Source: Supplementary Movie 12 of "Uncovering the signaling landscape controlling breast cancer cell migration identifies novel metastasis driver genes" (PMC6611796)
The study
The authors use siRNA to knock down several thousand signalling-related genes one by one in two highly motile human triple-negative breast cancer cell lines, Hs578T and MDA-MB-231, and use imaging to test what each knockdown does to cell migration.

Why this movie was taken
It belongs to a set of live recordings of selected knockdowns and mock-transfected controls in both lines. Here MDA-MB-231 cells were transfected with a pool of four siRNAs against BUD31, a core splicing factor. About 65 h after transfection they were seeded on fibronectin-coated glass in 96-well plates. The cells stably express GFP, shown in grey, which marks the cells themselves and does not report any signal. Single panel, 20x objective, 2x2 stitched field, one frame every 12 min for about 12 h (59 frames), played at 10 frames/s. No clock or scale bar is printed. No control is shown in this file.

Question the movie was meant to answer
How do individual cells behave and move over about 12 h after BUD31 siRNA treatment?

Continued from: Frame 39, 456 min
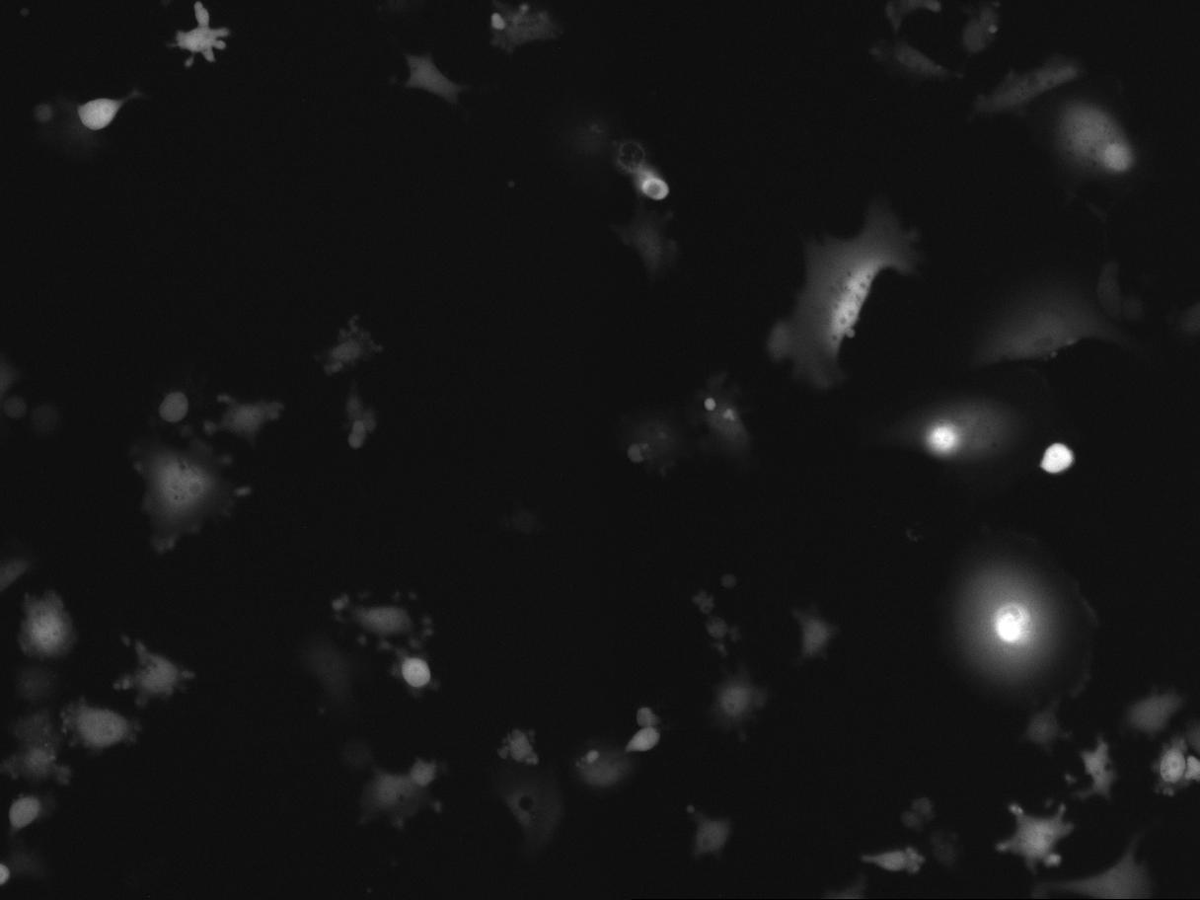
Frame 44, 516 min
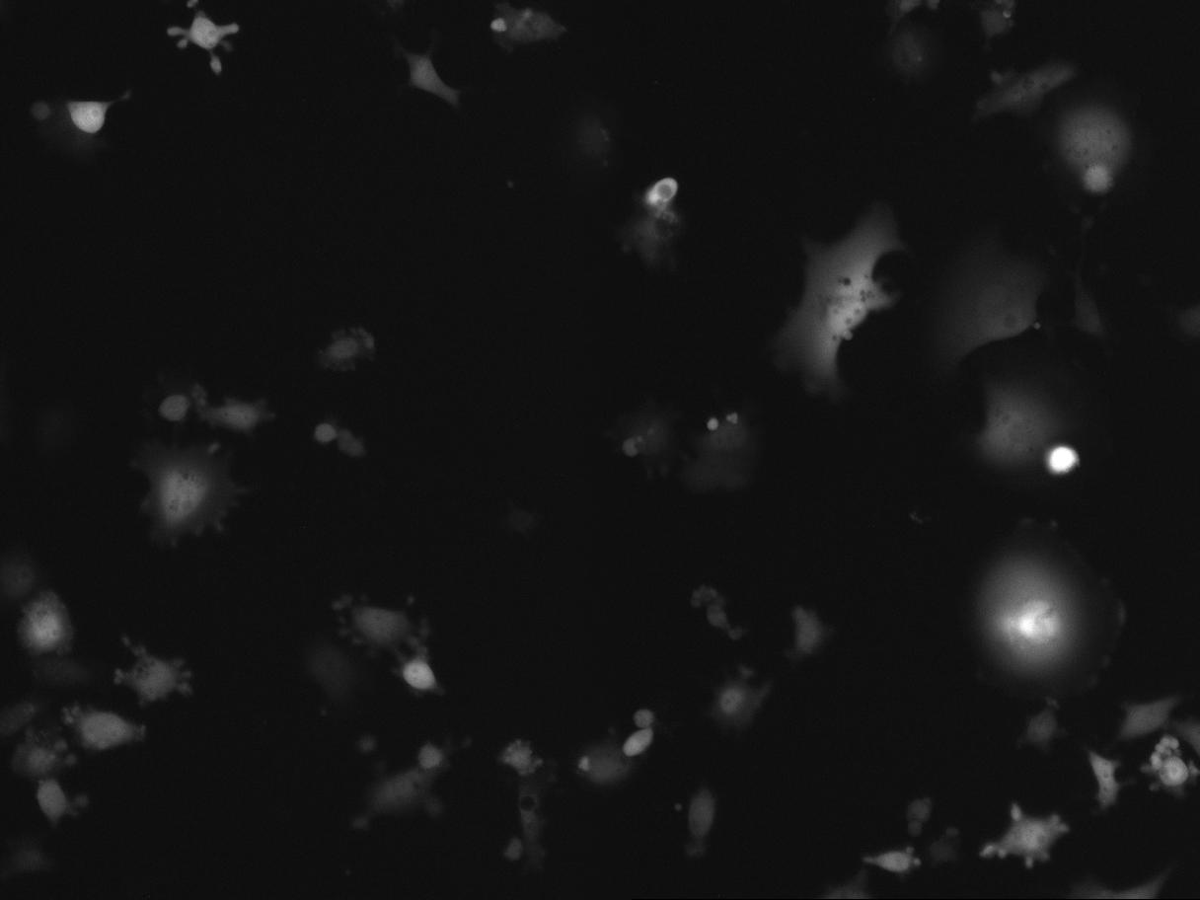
Polarity is now paying off in a few cells. The crescent-shaped cell next to the vacuolated one spreads a fan away from its smooth concave edge while drawing in its opposite tail, leaving a few beads at its rear, so its body moves by about half its own width. This fits actin-driven extension matched with myosin-driven release. The largest cell keeps its direction too, its centre and ruffled margin shifting the same way.

Between these two, the towed body, by now a granular sphere on its flat carrier, abruptly loses its GFP. Its peak brightness falls by more than half between 480 and 492 min and almost nothing is left by 516 min. The carrier grows no brighter and the light of the pair drops by about a third, so the protein is lost and not shared by fusion. Probably a dead cell's membrane ruptures, though acid quenching after engulfment is possible. The carrier then withdraws that end and shifts toward the compact cell, now a very bright sphere, which keeps its signal. That sphere shows no cleavage in an hour, making an ordinary mitosis less likely.

The vacuolated cell pushes a new process into its concave side yet stays put. A large dark vacuole appears near its upper margin at 492 min and moves inward, possibly a macropinosome. The lamella around the dark hole collapses into a knobbed strand.

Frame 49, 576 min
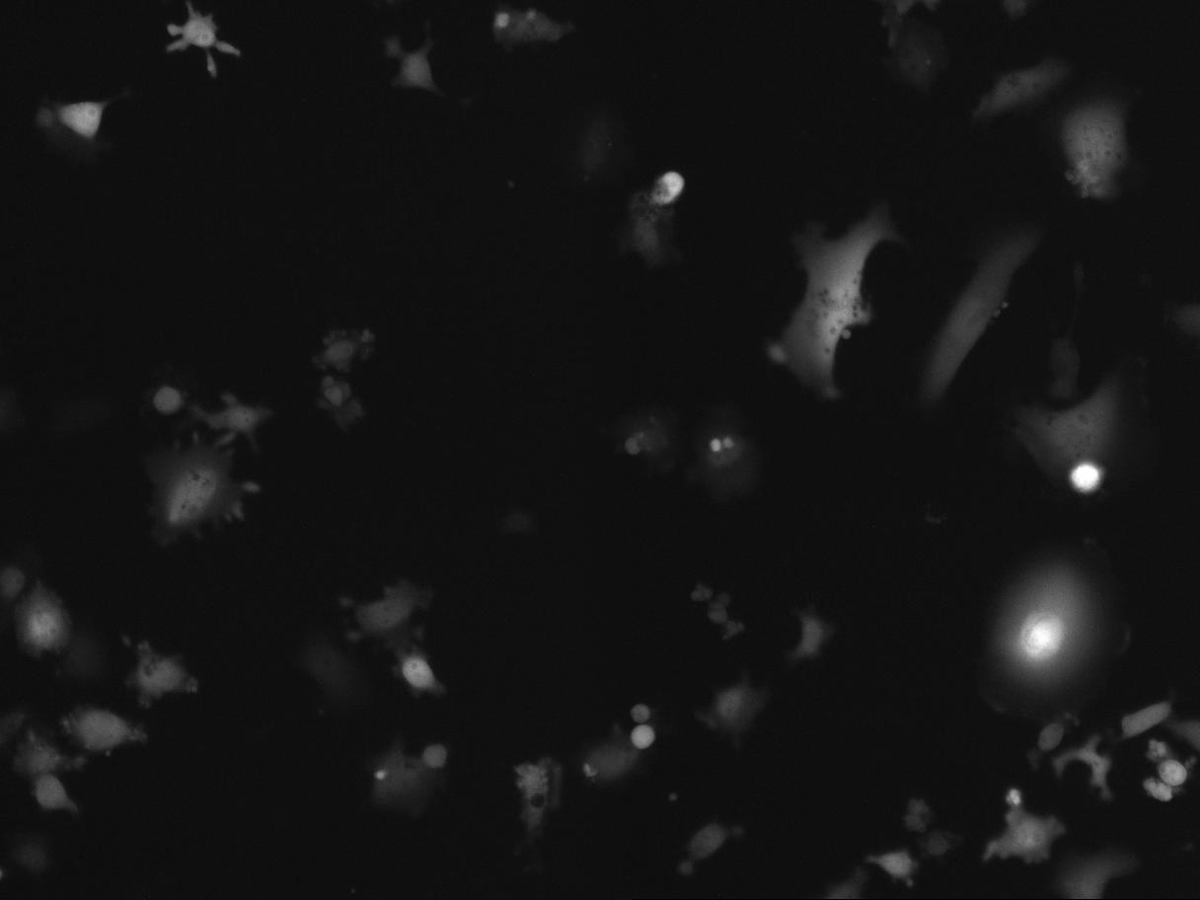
The crescent cell's polarity collapses, so the payoff I described was brief. Its broad fan narrows from about 528 min while the concave rear straightens, leaving by 576 min a thin spindle along that former rear edge. Probably Arp2/3-driven lamellar actin is lost as contraction and two opposed tip adhesions take over, trading a front for an axis.

The flat cell below re-polarises repeatedly, shifting sideways as a triangle and then forming a concave upper edge. The bright sphere shifts with it, perhaps pushed or tethered, and remains undivided after two hours, which favours arrest or poor adhesion over normal mitosis. A dim cell trailing a thin process moves in from above, so some real travel persists.

The vacuolated cell pulls the process on its concave side back to a short stub. The largest cell's lamella contracts to an oval with little displacement. In the upper right, a smooth sphere on a flat cell gives way to a granular cluster between 540 and 552 min. Unlike the towed body, this pair keeps its total GFP, so the sphere has changed shape without losing its contents; bleb formation or breakdown into closed fragments would fit.

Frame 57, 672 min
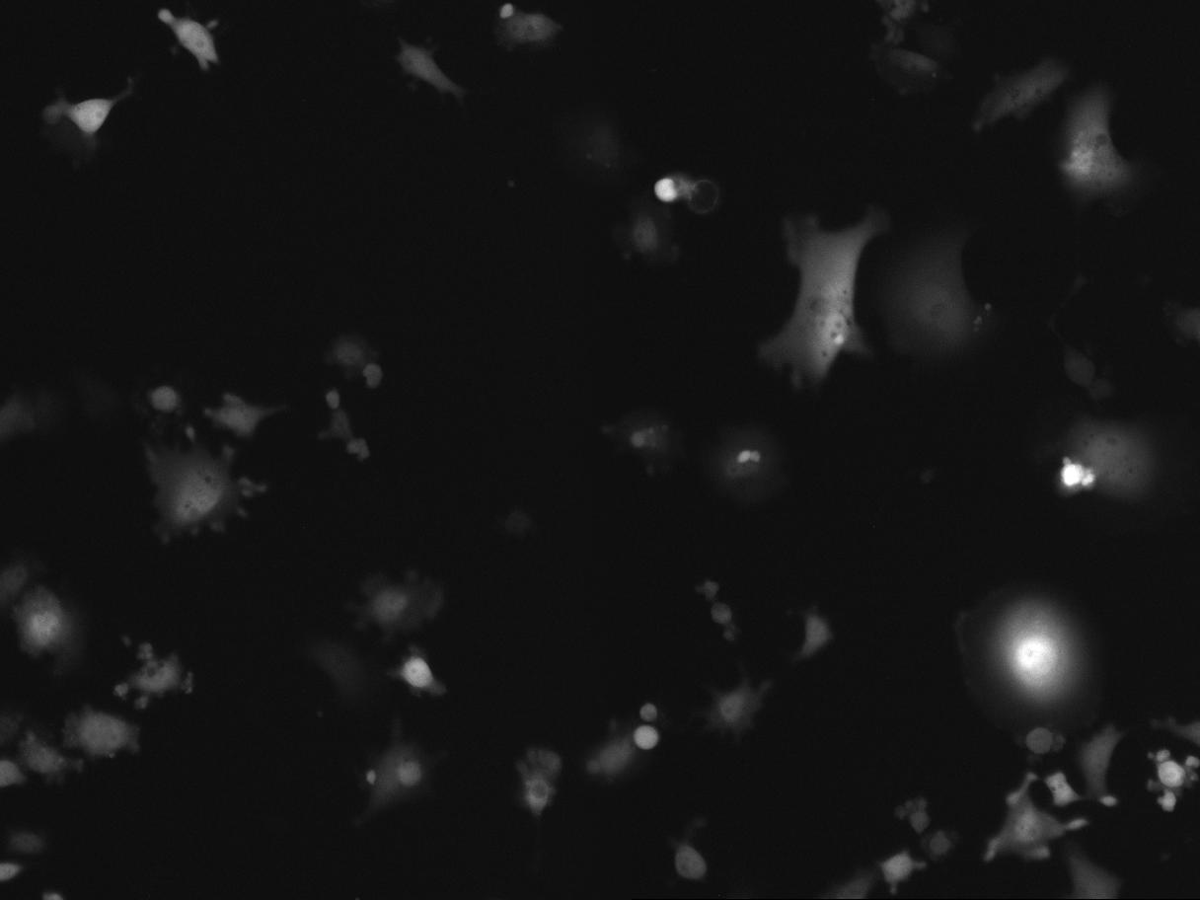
The long-rounded sphere on the flat cell breaks its symmetry without dividing. It stays smooth through 636 min, turns lumpy by 648 min and is a cluster of bright lobes at 672 min, more than three hours after rounding. Its total GFP does not fall, so its membrane is still closed. The lobes suggest strong cortical contraction with blebbing, perhaps death after mitotic arrest; other rounded cells here re-spread, so its fate is open. Its flat partner withdraws an arm, bends into a crescent and broadens again, with little net travel.

The thin spindle next to the vacuolated cell shortens into a compact polygon by 600 min, holds it at 612 min, then spreads a fan within 12 min that becomes a broad, dim sheet. The lamellar actin loss I proposed was thus quickly reversible, probably once contraction released the tip adhesions.

The largest cell returns to a nearly circular spread with ruffles on its former rear side, and its centre drifts slowly back, so its front has reversed. The upper-left star switches between several arms and a bipolar form almost in place, and the vacuolated cell stays anchored. The hollow body circles its bright cell again. Motility machinery works; persistent polarity remains scarce.

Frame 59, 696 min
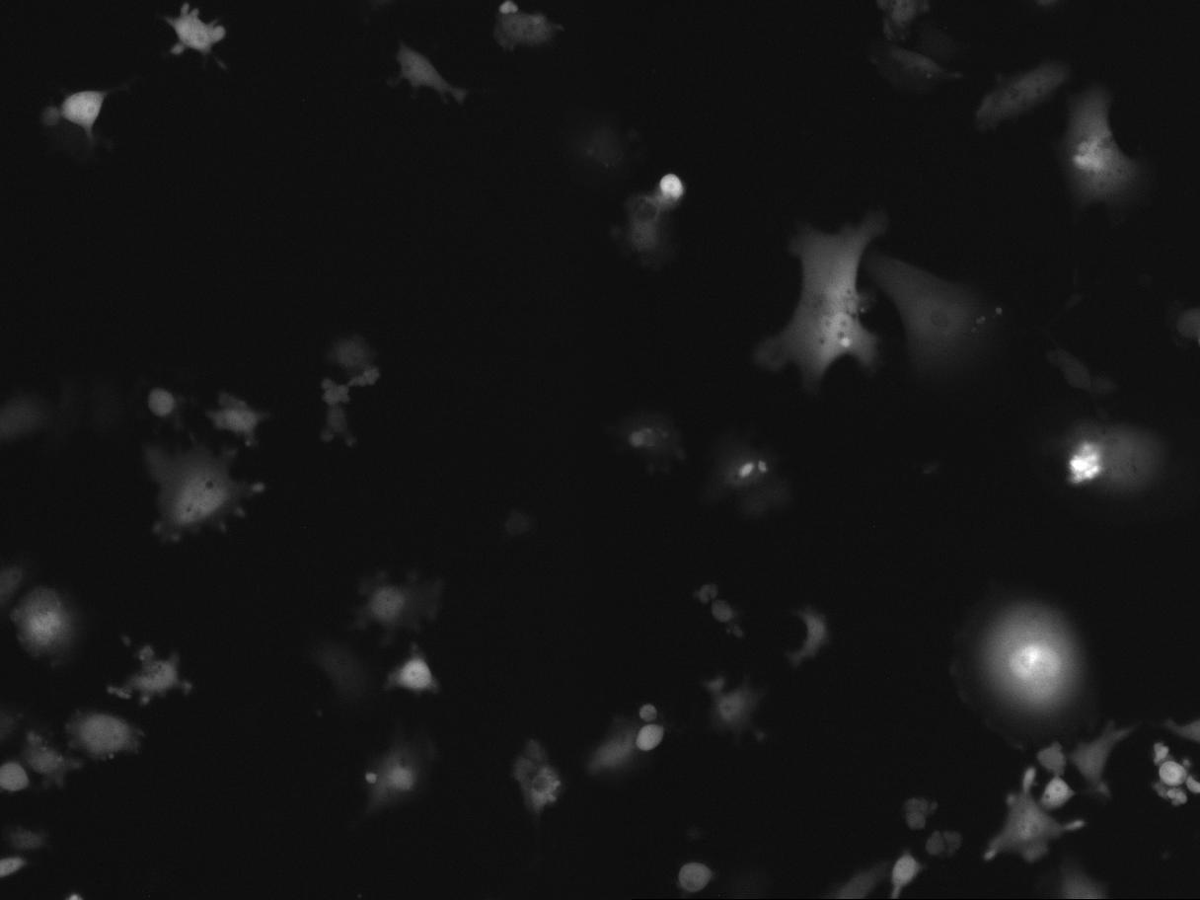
The cells end the recording as they began, spending contractility and actin assembly on shape changes that rarely become travel. The sheet next to the vacuolated cell loses its breadth within 24 min, becoming a triangle with a concave edge and a tip reaching toward its neighbour, so the fan it regained did not last. The vacuolated cell draws up its lower margin into an arch between two feet, probably because adhesions hold the feet while tension pulls the free edge inward.

The formerly spherical cell breaks into smaller, tightly packed lobes by 696 min. It still holds all its GFP, unlike the towed body when that faded, so it has not burst; apoptotic blebbing remains possible, as does contraction that could still reverse.

At upper left, the bipolar star sprouts knobbed arms again in place, while the largest cell keeps its nearly circular spread. Overall, protrusion and contraction persist while stable polarity is scarce. This could follow from BUD31 loss, but attributing it requires the control.

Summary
Migration requires actin-driven extension, fibronectin adhesion and myosin-driven rear release to act along one lasting axis. Here these activities continue, but in most cells the axis rarely persists. Cells grow and withdraw knobbed arms mostly in place. The vacuolated cell stays at its starting site throughout, and the upper-left star barely moves after entering from the top edge by 288 min.

Some cells do travel. The largest is the most persistent: centre and lamella advance together from the start, covering about four widths of its thick centre by 516 min, then its front reverses and it drifts slightly back. The flat cell that tows a bright, shrunken body ends two to three body widths away; the body loses its GFP abruptly at 480–516 min. The upper-left branched cell becomes a spindle and creeps away by more than its own width. Another cell forms a concave-backed crescent at 456–516 min, narrows to a spindle by 576 min, then spreads again.

The compact cell on the right stays put until about 336 min, polarises briefly at 408 min, rounds by 456 min and becomes lobed from 648 min. Protrusion and contraction therefore survive, while stable polarity probably limits travel.

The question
The movie answers this descriptively: most cells reshape actively, protruding, rounding and sometimes re-spreading, while travelling little, and a minority migrate. Comparing 0 and 696 min shows many cells near their original positions; the largest cell shows that sustained migration is still possible. In the paper's separate mock-control movie of this line, isolated cells shift about 2.5 times as far per 12 min, and net displacement over 3 h is roughly 3.5 times larger, so motility here is low but not abolished. That comparison is one field each, the mock field holds about twice as many cells, and automatic tracking there can confuse neighbours. Very large flat cells also occur in the mock, so they are not specific to this treatment. Knockdown is not measured, and siRNA off-target effects or general toxicity could contribute; replicate tracks and an siRNA-resistant BUD31 rescue would be needed.

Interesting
First, bright, rounded bodies sit on flat cells and have different fates. The towed body loses its GFP within about half an hour without its carrier brightening, probably rupture of a dead cell or acid quenching after engulfment. The upper-right sphere at 540–552 min and the compact cell at 648–696 min become granular or lobed but keep their GFP. BUD31 loss induces apoptosis in ovarian cancer cells (PMC9587234), and the sparse field would fit cell loss, though uneven seeding would too. Confidence in the GFP loss is high, in its cause low; membrane, lysosome and caspase reporters would distinguish these.

Second, I saw no unambiguous division, and one sphere stayed round for over three hours; in the mock movie a cell rounds and splits in roughly an hour. In triple-negative breast cancer cells, loss of several other splicing factors causes sororin intron retention and impaired mitosis, and BUD31 has been linked to sororin splicing in other models (PMC7919097), so mitotic arrest is possible. Confidence is low to moderate, since poor adhesion also rounds cells; image H2B and stain phospho-histone H3, with and without intronless sororin.

Third, several cells carry vacuoles, and a large one appears at 492 min. This could reflect macropinocytosis or disturbed endolysosomal traffic. The vacuoles are clear, but their origin is not; test dextran uptake, LAMP1 and the rescue.

